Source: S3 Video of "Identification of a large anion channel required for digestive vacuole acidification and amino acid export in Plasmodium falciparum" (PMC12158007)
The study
The authors isolate digestive vacuoles (DVs) from the malaria parasite Plasmodium falciparum, grown in human red blood cells, and use patch-clamp on single DVs to study transport across the DV membrane. The DV is the acidic organelle where haemoglobin is digested and the released heme is stored as hemozoin crystals.

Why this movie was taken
It is part of checking the state of the DVs after harvest. The parasite line is Dd2attB/CRT-GFP, in which the DV membrane protein PfCRT carries GFP (green). The DV was freshly harvested, with no drug treatment stated. Live confocal imaging, 60× oil objective, denoised by software; the grey background appears to be a transmitted-light image. Single panel; the paper does not identify the other objects in the field. The printed clock runs from 0 to 1 min over 61 frames, about 1 s apart (the methods give a recording speed of 30 frames per second). Scale bar 2 µm.

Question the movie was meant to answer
What do the hemozoin and the GFP-marked membrane of a freshly isolated DV look like over time, and does anything in the DV change or move?

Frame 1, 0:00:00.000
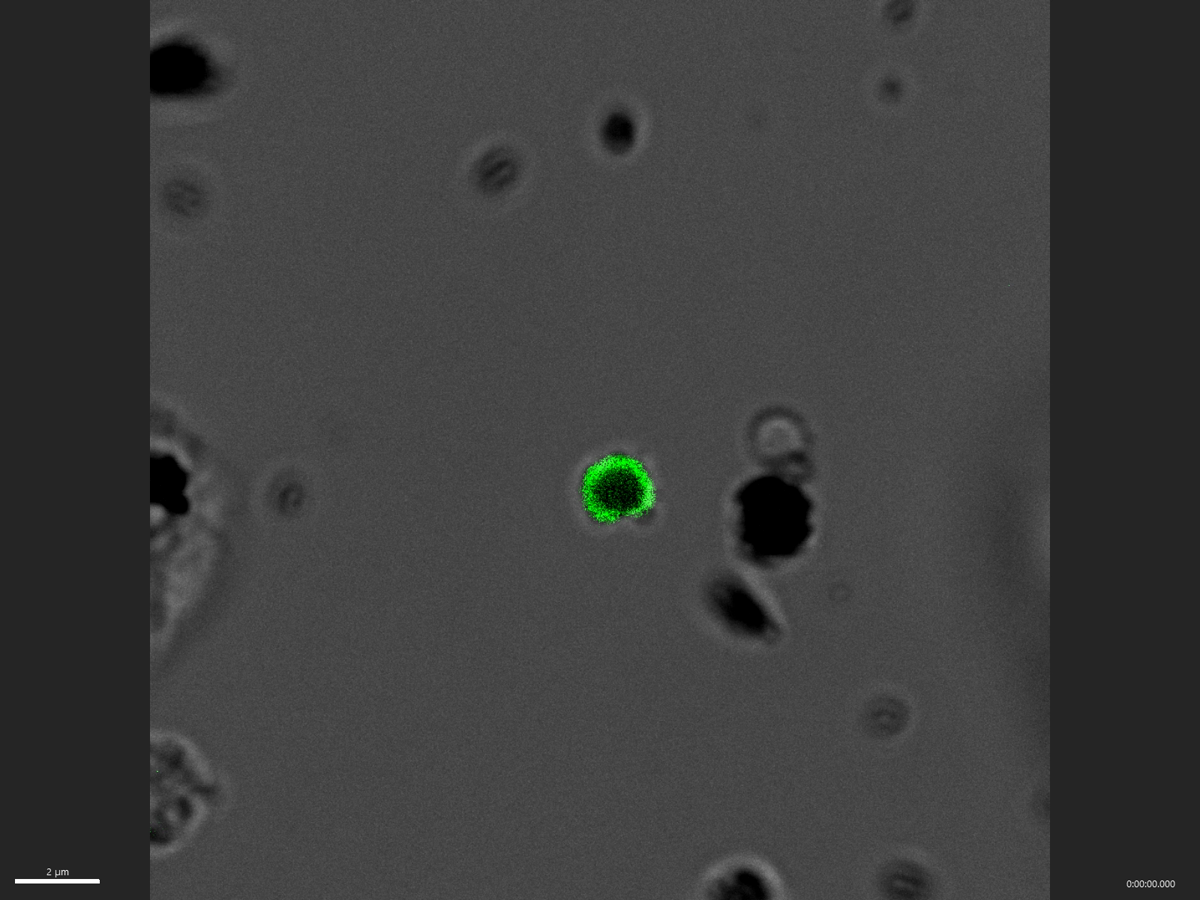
The digestive vacuole (DV) is the malaria parasite's stomach. In the living parasite, haemoglobin taken up from the red cell is cut by proteases in a lumen that proton pumps keep near pH 5, and the toxic heme this frees is locked into hemozoin crystals. PfCRT, a transporter in the DV membrane, is thought to export digestion products such as peptides; the Dd2 form also carries chloroquine out. Here the DV has been taken out of both parasite and host cell, so the movie asks whether membrane and contents stay intact and whether the crystals still move, as they do in the fluid lumen of DVs inside live parasites.

At the start, one DV about 1.7 µm across carries PfCRT-GFP around nearly its whole edge, so the membrane has kept its transporter and looks largely continuous. The signal thins at one point on the lower edge, beside a small unlabelled bump; one optical section cannot say whether that is a break, a fold or attached debris. The dark core is probably light-absorbing hemozoin filling much of the lumen. Nearby dark bodies lack PfCRT-GFP and may be free hemozoin or other parasite remains. A single frame cannot show motion, acidity or transport.

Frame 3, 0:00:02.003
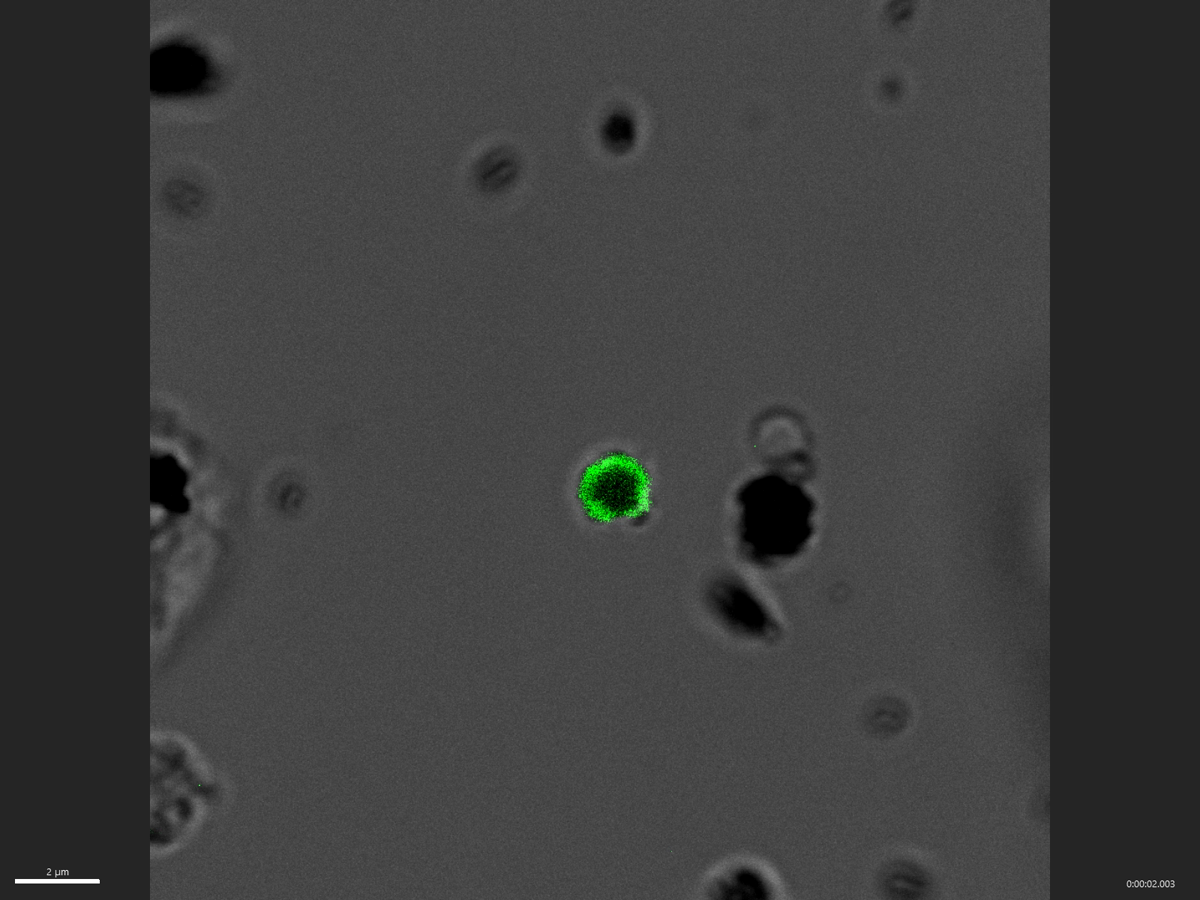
The isolated DV rocks slightly in place, with its PfCRT-GFP membrane and dark contents moving together. Over two seconds it shifts by less than 0.1 µm while most neighbouring bodies hold still, so this is not stage drift. A free sphere of this size in water would typically diffuse about a micrometre in that time, so the DV is probably loosely stuck to the glass and jostled by thermal motion. No energy-driven process is needed to explain it.

PfCRT-GFP stays around the edge and the DV keeps its size, with no sign of swelling or rupture. The thin spot persists, so it is a real local feature rather than pixel noise, though still not proof of a hole. The unlabelled bump beside it looks darker and better defined, probably because the DV tilted and brought it into focus.

The presumed hemozoin core shows no clear movement relative to the membrane. Individual crystals are not resolved, so small or fast jostling inside the lumen could be missed.

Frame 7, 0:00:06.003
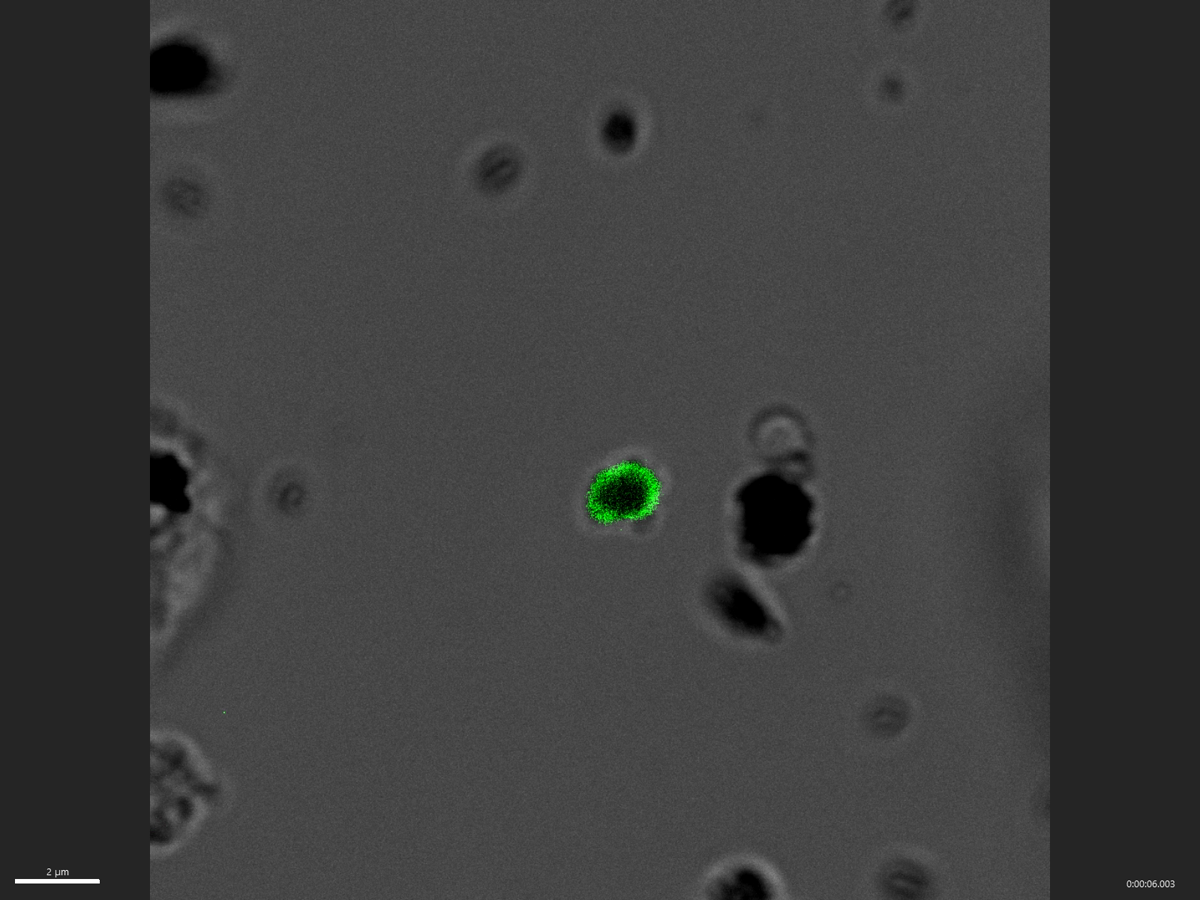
The isolated DV makes a larger rocking movement and now presents a different outline. For about three seconds it jitters back and forth by 0.1–0.2 µm at a time. Within the last second it moves roughly 0.3 µm toward the large dark neighbour, and its section changes from nearly round to an oval of about 1.85 by 1.45 µm. The neighbours stay put, and the step is still short of free diffusion, which supports a loosely tethered body driven by thermal motion.

The DV turns with this step: the bump and the pattern around the rim swing some 15–25° away from the neighbour. It has probably tilted as well, because the bump, sharp at 3 and 5 s when the DV lies farthest from the neighbour, blurs as it swings in. A flexible membrane changing shape, or movement during the laser scan, could contribute to the oval. An oval section alone does not show volume loss.

PfCRT-GFP now borders almost the whole section, with only a shallow dip at the former thin spot. This weakens the case for a large hole there. The dark body, presumably hemozoin, turns oval with the membrane, with no resolvable movement of its own.

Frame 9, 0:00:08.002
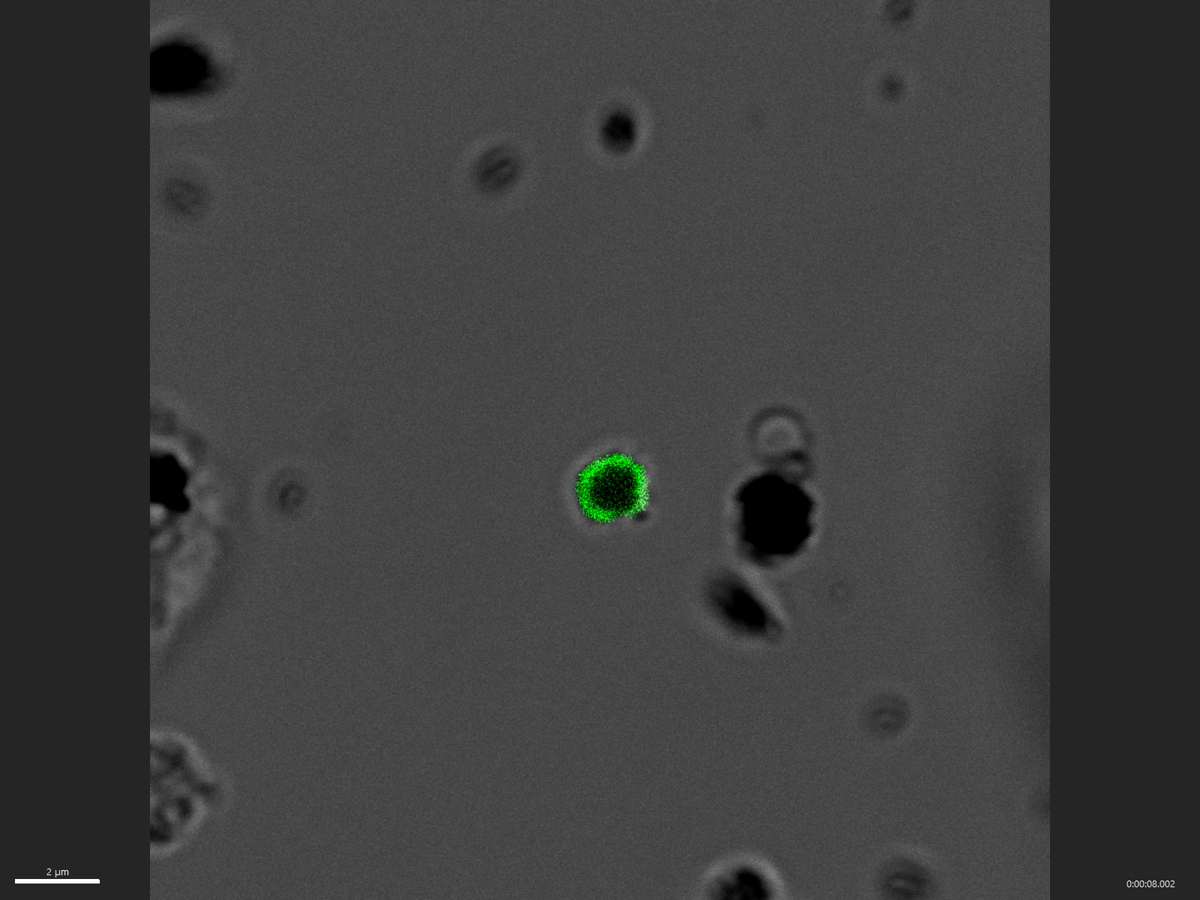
The isolated DV swings back and rounds up again, so its oval outline was temporary. It moves away from the large dark neighbour in two steps, about 0.1 then 0.2 µm, undoing much of the earlier displacement while the neighbours stay still. This back-and-forth is what thermal motion on a loose tether would produce; no motor or energy supply is needed. The section is now about 1.7 by 1.6 µm, which argues against lasting collapse or volume loss and fits tilting, although a flexible membrane could also deform and recover.

The unlabelled bump sharpens again and, with the shallow dip in the PfCRT-GFP signal, shifts some 15–20° around the rim. Moving together, they suggest the DV also turned, with the bump attached to it. PfCRT-GFP still surrounds the DV with no obvious rupture.

The core looks rounder, probably because the section passes closer to the DV's middle. The presumed hemozoin still shows no resolvable movement of its own.

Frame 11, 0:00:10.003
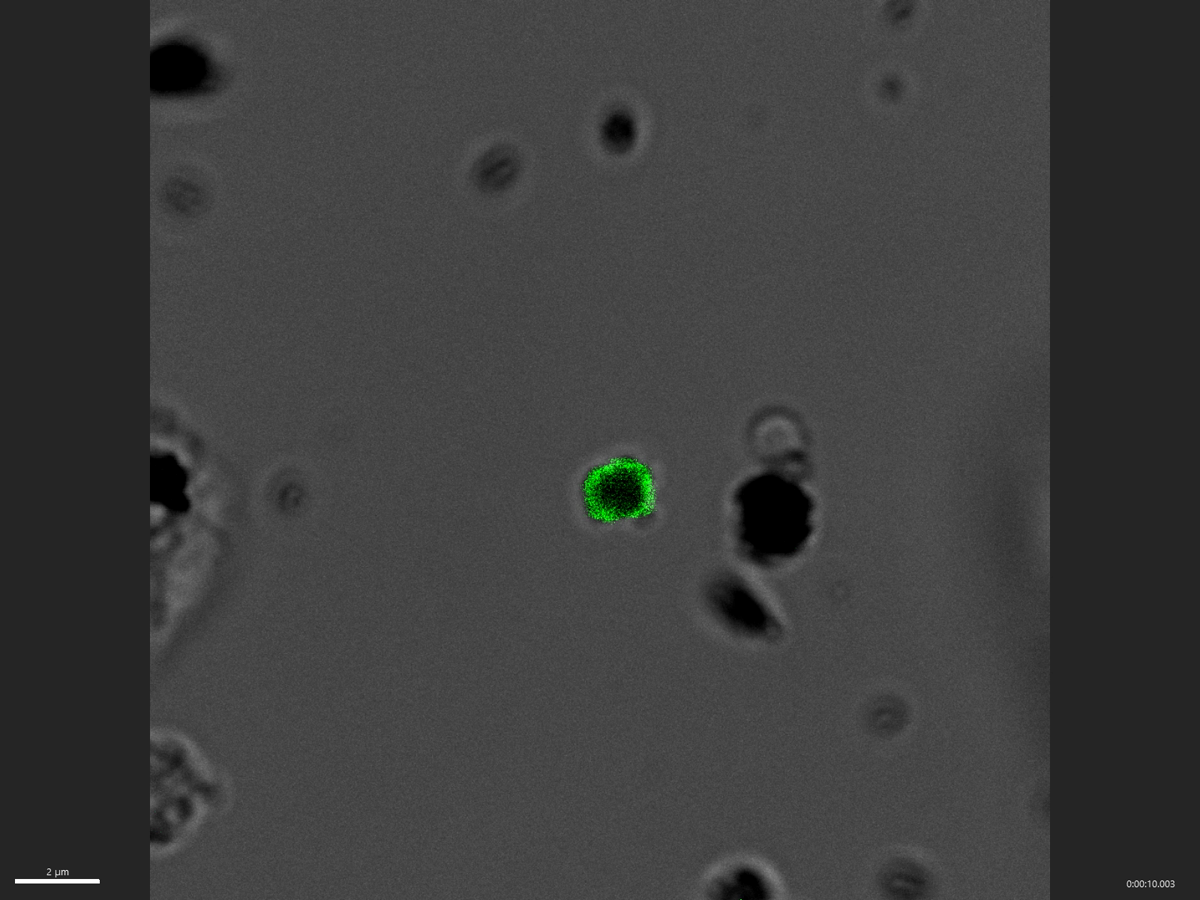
The isolated DV swings back toward the large dark neighbour, reversing its last movement while the surrounding bodies stay still. Most of the roughly 0.15–0.2 µm shift happens in the first second. Movement that keeps changing direction without net travel again fits thermal jostling on a loose tether.

The attached bump blurs as the DV swings inward, as it did at 6 s, and it sharpened on the outward swing at 8 s. This pairing of bump and position is what a body rocking about its attachment would give, lifting or lowering the bump through focus. The section flattens modestly, to about 1.8 by 1.55 µm, but it was also flattened at 3 s with the bump sharp, so flattening does not go with blurring. The step on the upper shoulder lies where the dark contents have shown a shallow dent since the start, so it is probably a real irregularity, although flexing or movement during scanning could exaggerate it.

PfCRT-GFP still encloses the DV, with a shallow dip persisting near the bump. Its band looks broader on the lower side away from the neighbour, probably because the membrane there is cut obliquely, rather than because the transporter has moved. The presumed hemozoin core travels with the DV; no separate movement is resolved.

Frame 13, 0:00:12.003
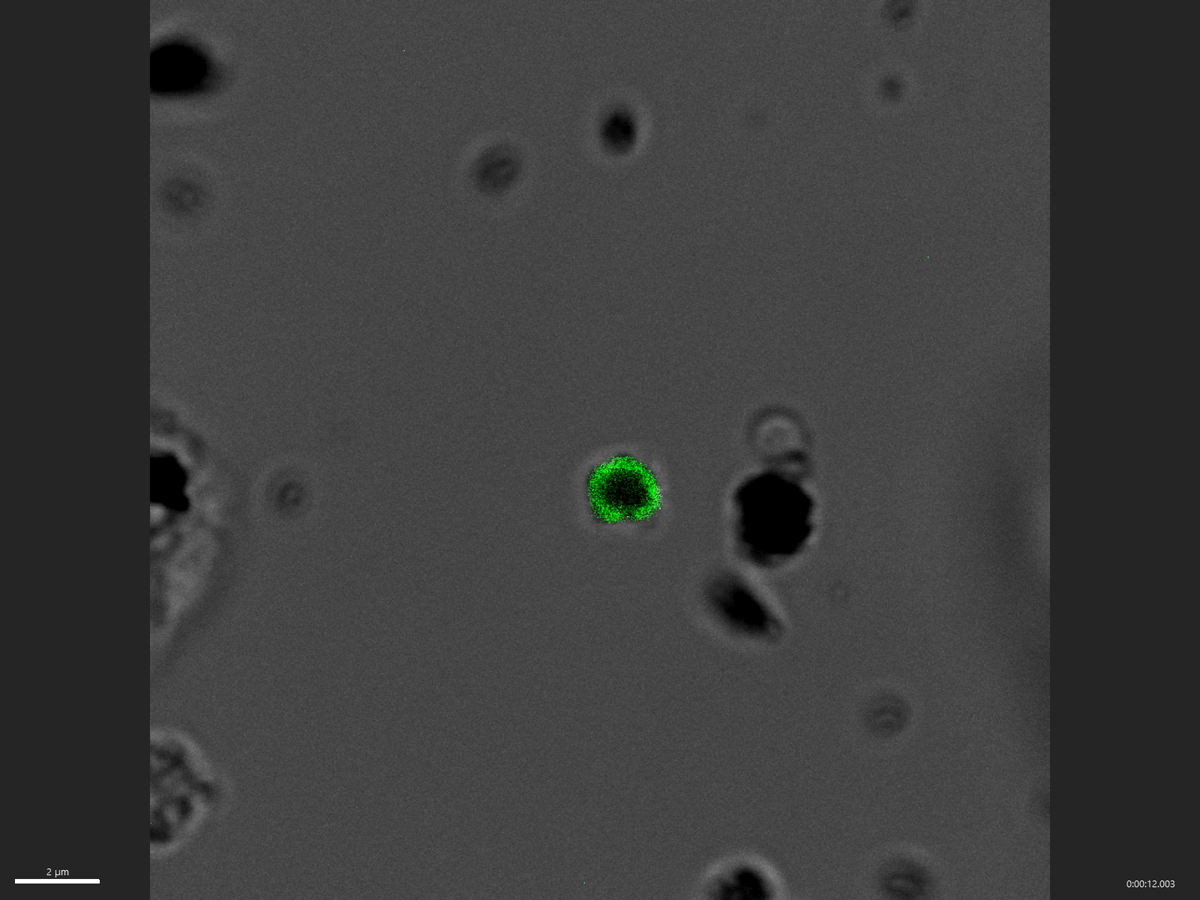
The isolated DV keeps rocking and loses the angular outline it had at 10 s. It stays almost in place for the first second, then moves a further 0.1 µm or so toward the large dark neighbour while the surrounding bodies hold still. The step in the PfCRT-GFP outline on its upper shoulder smooths into a curve, yet the dark contents keep a shallow dent in the same place. The irregularity there probably belongs to the DV, and the membrane outline shows it only at some tilts; it gives no evidence of membrane damage.

The section stays about 1.75 by 1.55 µm, with no sign of swelling or collapse. PfCRT-GFP still encloses it, but the persistent dip now looks like a narrow indentation, with the bump fainter again after this inward step. A fold or a spot where something is attached would explain this as well as a small gap; a large opening remains unlikely.

The centre looks less sharply bounded beneath a broad lower rim because more membrane signal overlies it. The dark body itself is not smaller in transmitted light, so no crystals have visibly dissolved or left, and a tilted or off-centre section is enough to explain the change.

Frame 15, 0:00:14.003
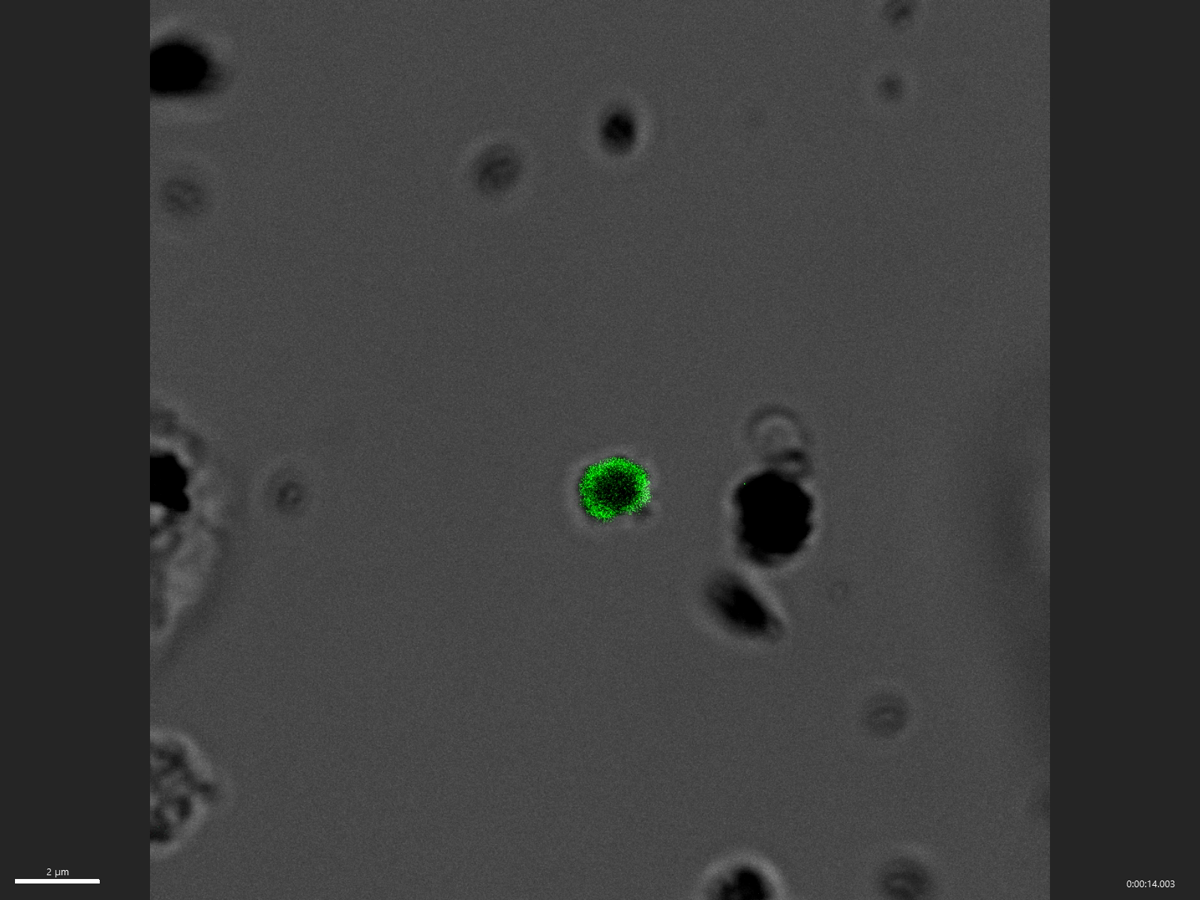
The isolated DV reverses direction again, swinging about 0.2 µm away from the large dark neighbour, mostly in the second second, while the surrounding bodies stay put. It returns rather than travelling on, which still fits a loosely held body jostled by thermal motion.

The unlabelled bump comes back as a distinct dark spot on the side facing the neighbour, so its earlier fading was not detachment. It again sharpens as the DV swings outward, and the bodies nearby do not sharpen with it, so a change of focus is an unlikely cause. Rocking about the attachment explains it best. The section does not round up this time: it remains roughly 1.75 by 1.5 µm, so the bump follows the swing rather than the roundness of the section.

PfCRT-GFP still surrounds the DV. The narrow indentation opens into a shallow notch beside the bump, as a flexing fold or a new section angle would produce. The presumed hemozoin core looks better bounded again, probably through the same change of section; no separate crystal movement is resolved.

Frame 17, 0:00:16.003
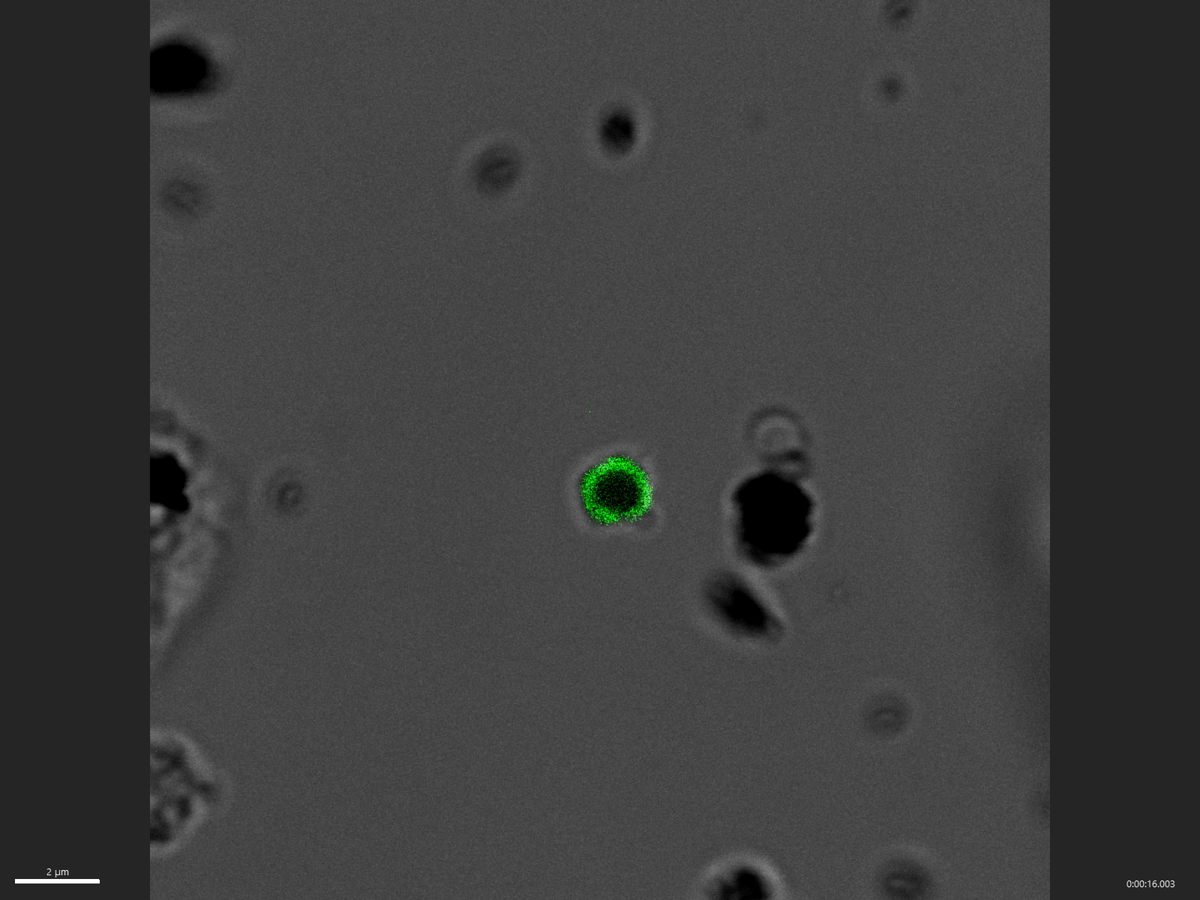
The isolated DV rounds up again while staying almost in place. At 15 s its outline is briefly lopsided, with a bulge on the upper rim and a squared corner near the bump, yet one second later it is smooth and about 1.75 by 1.6 µm. Such a quick recovery again points to a brief flex, tilt or movement during scanning, and argues against lasting damage, shrinkage or swelling. The bulge lies beside the dent that the dark contents keep throughout, so a tilt may simply have brought that irregularity into the section.

PfCRT-GFP now forms a more even band, and the notch beside the bump narrows to a slight thinning. The membrane there probably folds or turns through the focal plane, since a large hole should not nearly close and reopen this way. The bump fades only slightly, as expected for a DV that has moved less than 0.1 µm back toward the neighbour, even though the section changes a good deal.

The presumed hemozoin core looks darker, rounder and better bounded, probably because the section passes nearer the DV's middle. No separate crystal movement is resolved.

